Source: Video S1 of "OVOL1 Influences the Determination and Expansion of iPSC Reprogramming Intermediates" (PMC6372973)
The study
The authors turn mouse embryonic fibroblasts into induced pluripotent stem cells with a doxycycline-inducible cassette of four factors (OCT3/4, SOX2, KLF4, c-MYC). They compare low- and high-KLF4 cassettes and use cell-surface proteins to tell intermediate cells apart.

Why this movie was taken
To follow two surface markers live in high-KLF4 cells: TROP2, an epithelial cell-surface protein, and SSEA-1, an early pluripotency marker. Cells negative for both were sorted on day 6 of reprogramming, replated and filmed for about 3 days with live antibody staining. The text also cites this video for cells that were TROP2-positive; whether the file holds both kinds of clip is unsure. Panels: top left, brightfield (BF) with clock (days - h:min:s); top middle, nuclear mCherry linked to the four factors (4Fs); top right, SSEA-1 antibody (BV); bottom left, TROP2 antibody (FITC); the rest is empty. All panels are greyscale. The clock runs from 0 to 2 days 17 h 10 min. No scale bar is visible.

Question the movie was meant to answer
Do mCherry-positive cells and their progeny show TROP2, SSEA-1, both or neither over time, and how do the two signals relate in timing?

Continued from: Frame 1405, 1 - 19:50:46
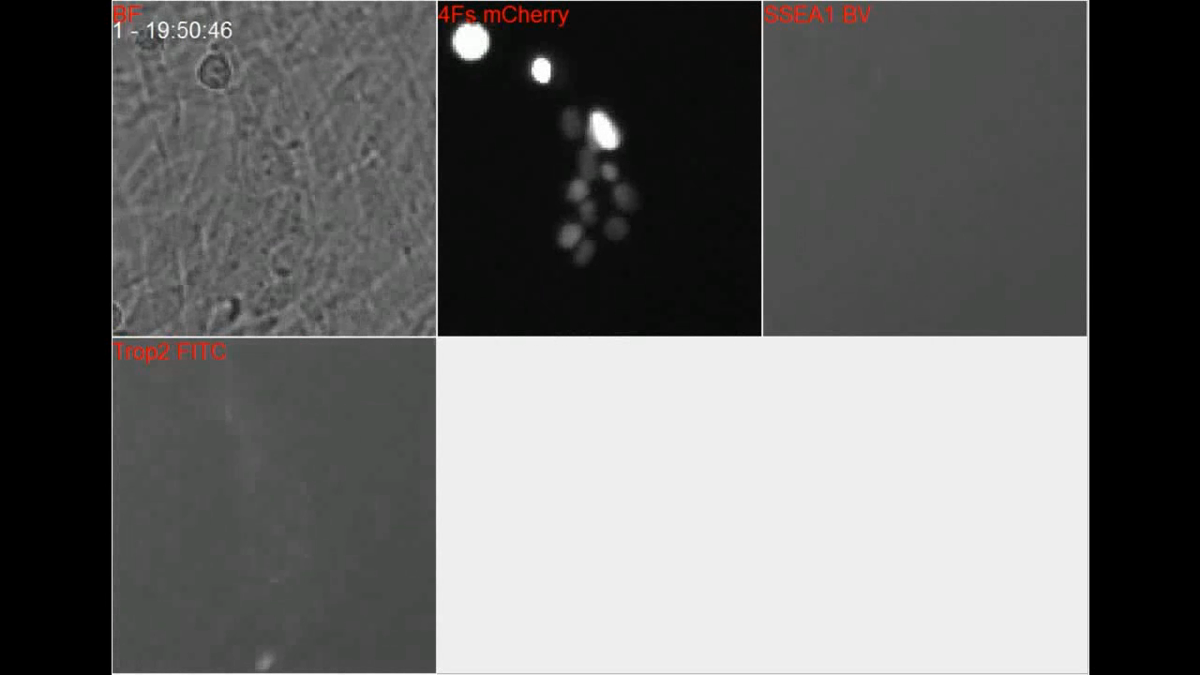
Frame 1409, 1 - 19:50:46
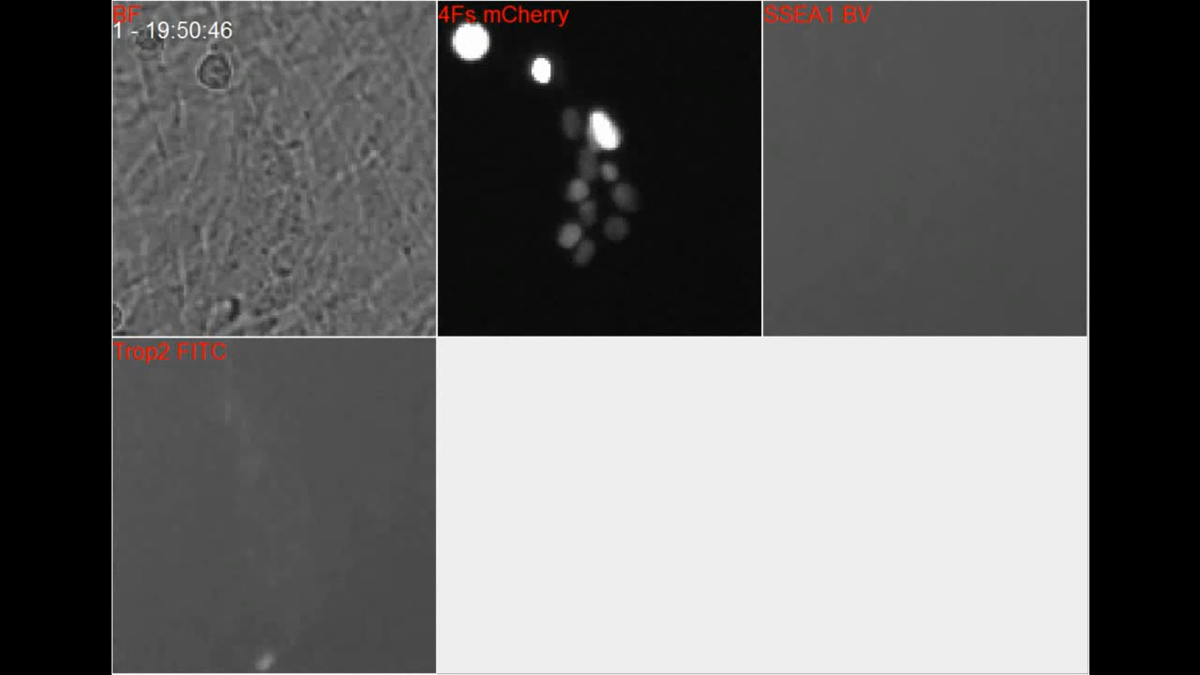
The cells have not advanced in time: the clock is still at 1 - 19:50:46, so this is the same time point and the slight differences in faint TROP2 texture come from video compression, not from protein moving or being lost. The roughly nine dim-mCherry cells, their undivided bright relative and the two intensely positive rounded cells all hold their positions.

What the repeated view does test is the weak TROP2 signal. A faint haze running from the smaller rounded newcomer down along the family is present both times, so low-level surface or internalised TROP2 probably remains on these cells. The small separate fleck near the family's lower end does not repeat, so it should not be read as a TROP2-positive structure. SSEA-1 stays undetectable over every cassette-positive cell.

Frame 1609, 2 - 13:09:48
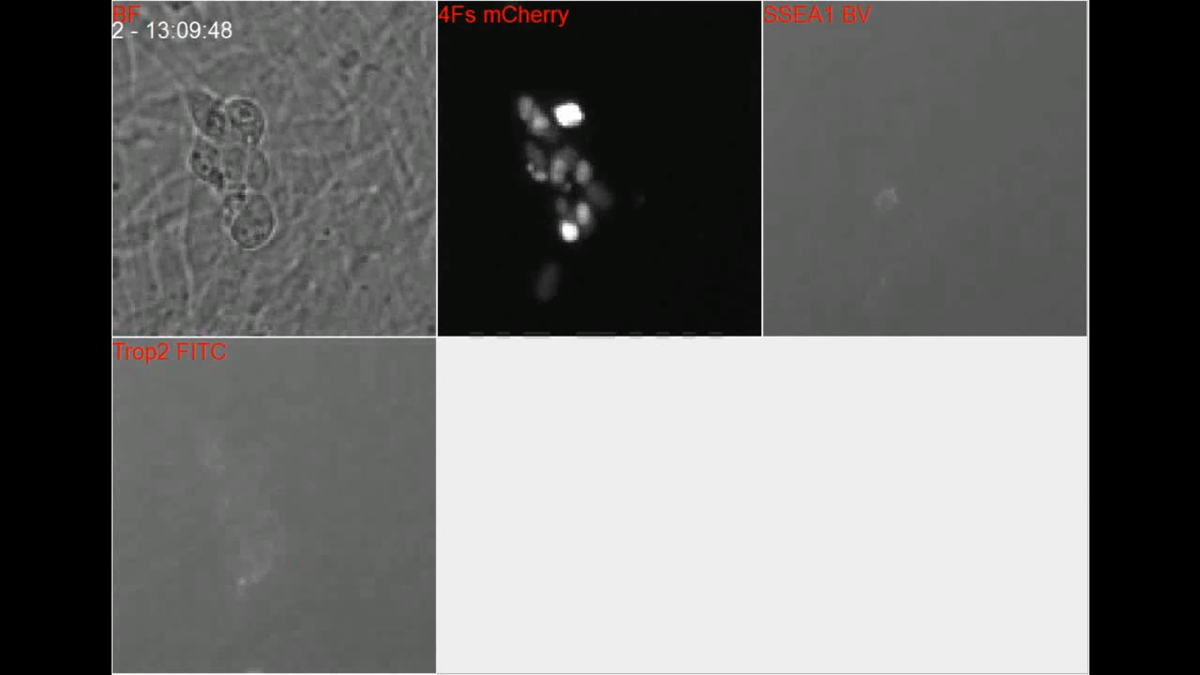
The TROP2-positive family contracts into a tight, raised cluster, and one small part of it finally shows SSEA-1. Background jumps in both antibody channels at 44 h 39 min, after a gap in imaging, probably from fresh antibody. TROP2 then traces the family's outline by about 49 to 50 h, strongest at its lower end, so the earlier fading did reflect poor labelling at least in part, not lasting TROP2 loss. It dims again by 58 h.

SSEA-1 shows only faint specks until a ring-like patch appears within the cluster at about 58 h and stays through 61 h. Its delay of some 13 h after the background jump favours late acquisition by a cell, although nonspecific binding to a dying one is possible.

One family cell divides at about 54 h 40 min, its mCherry spreading into a halo before small nuclei follow. Other cells fail. The bright newcomer touches the family by about 50 h, and at 52 h its intense nuclear mCherry drops within half an hour and never recovers while the cell turns granular; this is too fast for falling cassette expression and too lasting for mitosis, so its nucleus probably ruptured or the cell is dying. Near 59 to 60 h a small, very bright mCherry body condenses and then breaks into specks beside new dark granules, which fits apoptosis. Compaction probably reflects stronger adhesion and contractility. One dim cell is left outside the cluster.

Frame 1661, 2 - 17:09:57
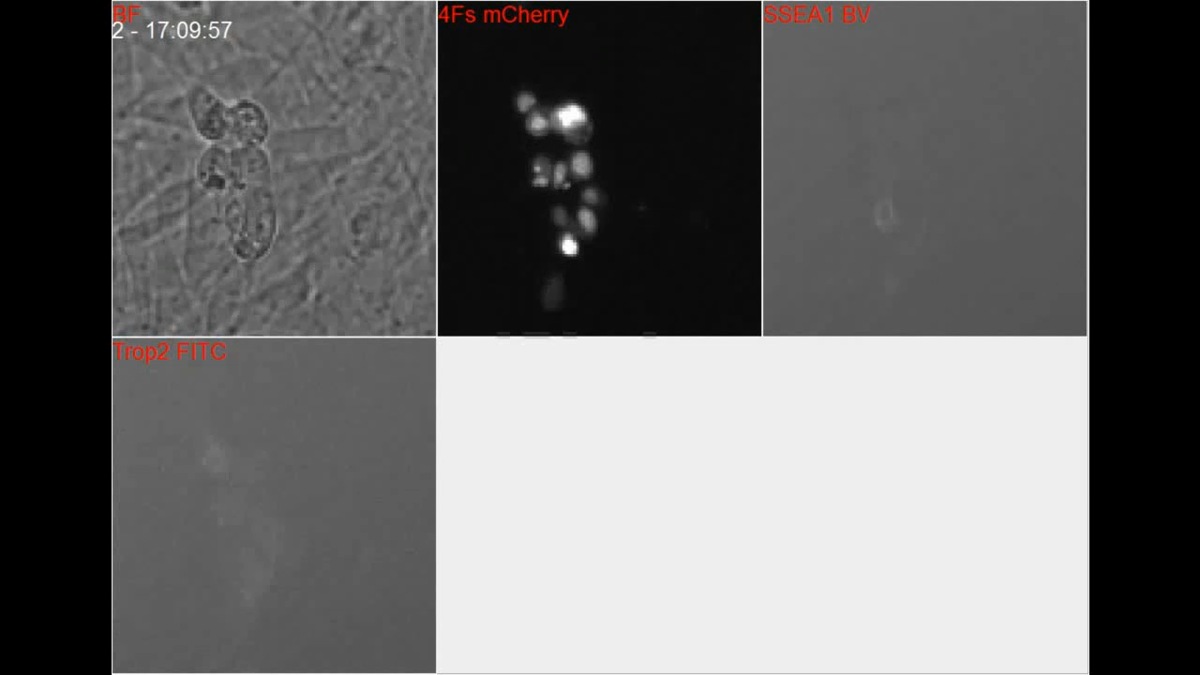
The TROP2-positive family stays compact while one member shows SSEA-1 more convincingly. The earlier patch opens into an oval outline around a small, dim mCherry nucleus on the inner side of the cluster's lower end. This smooth rim favours epitope on a cell surface over random sticking, although a dying cell is still possible. Most relatives remain without clear SSEA-1, so acquisition is late and local here, and high cassette expression is not what distinguishes this cell.

The lower cells lengthen together, probably relaxing or repacking. In the last half hour to hour, mCherry from the strongly positive upper cell spreads into a dimmer, uneven lobe. That could be nuclear-envelope breakdown in mitosis, nuclear rupture in a dying cell or an overlapping neighbour. Fragmented mCherry with dark granules persists in another cell, favouring death there.

TROP2 survives as faint haze and a small patch on the upper tapered cell, too weak to tell whether the SSEA-1-positive cell still carries it.

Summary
Doxycycline-driven OCT3/4, SOX2, KLF4 and c-MYC push fibroblasts toward an epithelial surface, reported by TROP2, and early pluripotency, reported by SSEA-1. In the first clip, a double-negative founder divided at about 4 h 43 min. TROP2 appeared tentatively at about 9 h 13 min and outlined its daughters by 11 h 43 min. Both daughters entered mitosis about an hour apart, near 15 and 16 h. SSEA-1 rose faintly at about 15 h and was clear by 16 h 43 min. The family stayed cohesive, and SSEA-1 became patchy and unequal as divisions brought it to about nine nuclei by 2 d 17 h 40 min.

In the second clip, sorted TROP2-positive cells spread by 3 h and divided repeatedly without clear SSEA-1 for over two days. They contracted into a cluster by about 50 h. One faint SSEA-1 patch appeared at about 58 h and became a rim around one cell by 2 d 17 h 10 min, while some cells in the cluster probably died. mCherry persisted in both families. TROP2 signal followed antibody supply as well as biology: it became visible again after probable antibody addition at about 44 h 39 min in both clips, so its fading does not establish downregulation.

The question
The movie answers partly. The first family went from neither marker (0 h) to TROP2 alone (from about 9 h 13 min, outlined by 11 h 43 min), then both (from about 16 h 43 min), so TROP2 became detectable about 6–8 h before SSEA-1. Differences in antibody sensitivity could alter that gap. TROP2 edges were still visible on the SSEA-1-bearing family at about 2 d 1 h 40 min. By 2 d 10 h 40 min SSEA-1 persisted while TROP2 was only a haze, so a later SSEA-1-only state is unproven.

The second family began TROP2-positive and SSEA-1-negative. SSEA-1 was still absent at 22 h 20 min and faint in one cell at 2 d 17 h 10 min, where co-expression is unresolved. TROP2 therefore precedes SSEA-1 here, but does not ensure its prompt acquisition. In other work the step to an SSEA-1-positive state is likewise described as rate-limiting (PMC4642739). Two families cannot give frequencies.

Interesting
Close relatives acquired SSEA-1 unequally, and strong mCherry did not predict it. Both SSEA-1-rich and SSEA-1-poor cells kept dividing. Differences in chromatin or fucosyltransferase expression could explain the inequality; FUT9 makes this epitope in mouse cells (PMC6480091). I am fairly confident of the inequality, less of its cause, because antibody patching and overlap distort the signal. Lineage tracking with a fucosyltransferase reporter, plus endpoint staining with fresh antibody, would test it.

One very strongly mCherry-positive cell showed no completed division in the second clip while dimmer relatives cycled roughly every 10–18 h, and another very bright cell that joined the cluster abruptly lost its nuclear mCherry. Excess factor dose may cause arrest or stress; the four factors drive some cells into senescence in other work (PMC5847859). Confidence is low to moderate: these are two cells, and the first one's late mCherry spreading is ambiguous. Doxycycline titration with a cell-cycle reporter and p21 and apoptosis measurements would test it.

Tight packing accompanied SSEA-1 in both families. In the first it began at about 15–17 h, together with the SSEA-1 rise and partly through mitotic rounding; in the second it came at about 50 h, some 8 h before the late SSEA-1. Adhesion might support progression, or merely accompany it. Confidence is low. Live E-cadherin imaging, with E-cadherin blocking or enforced aggregation, would test cause.

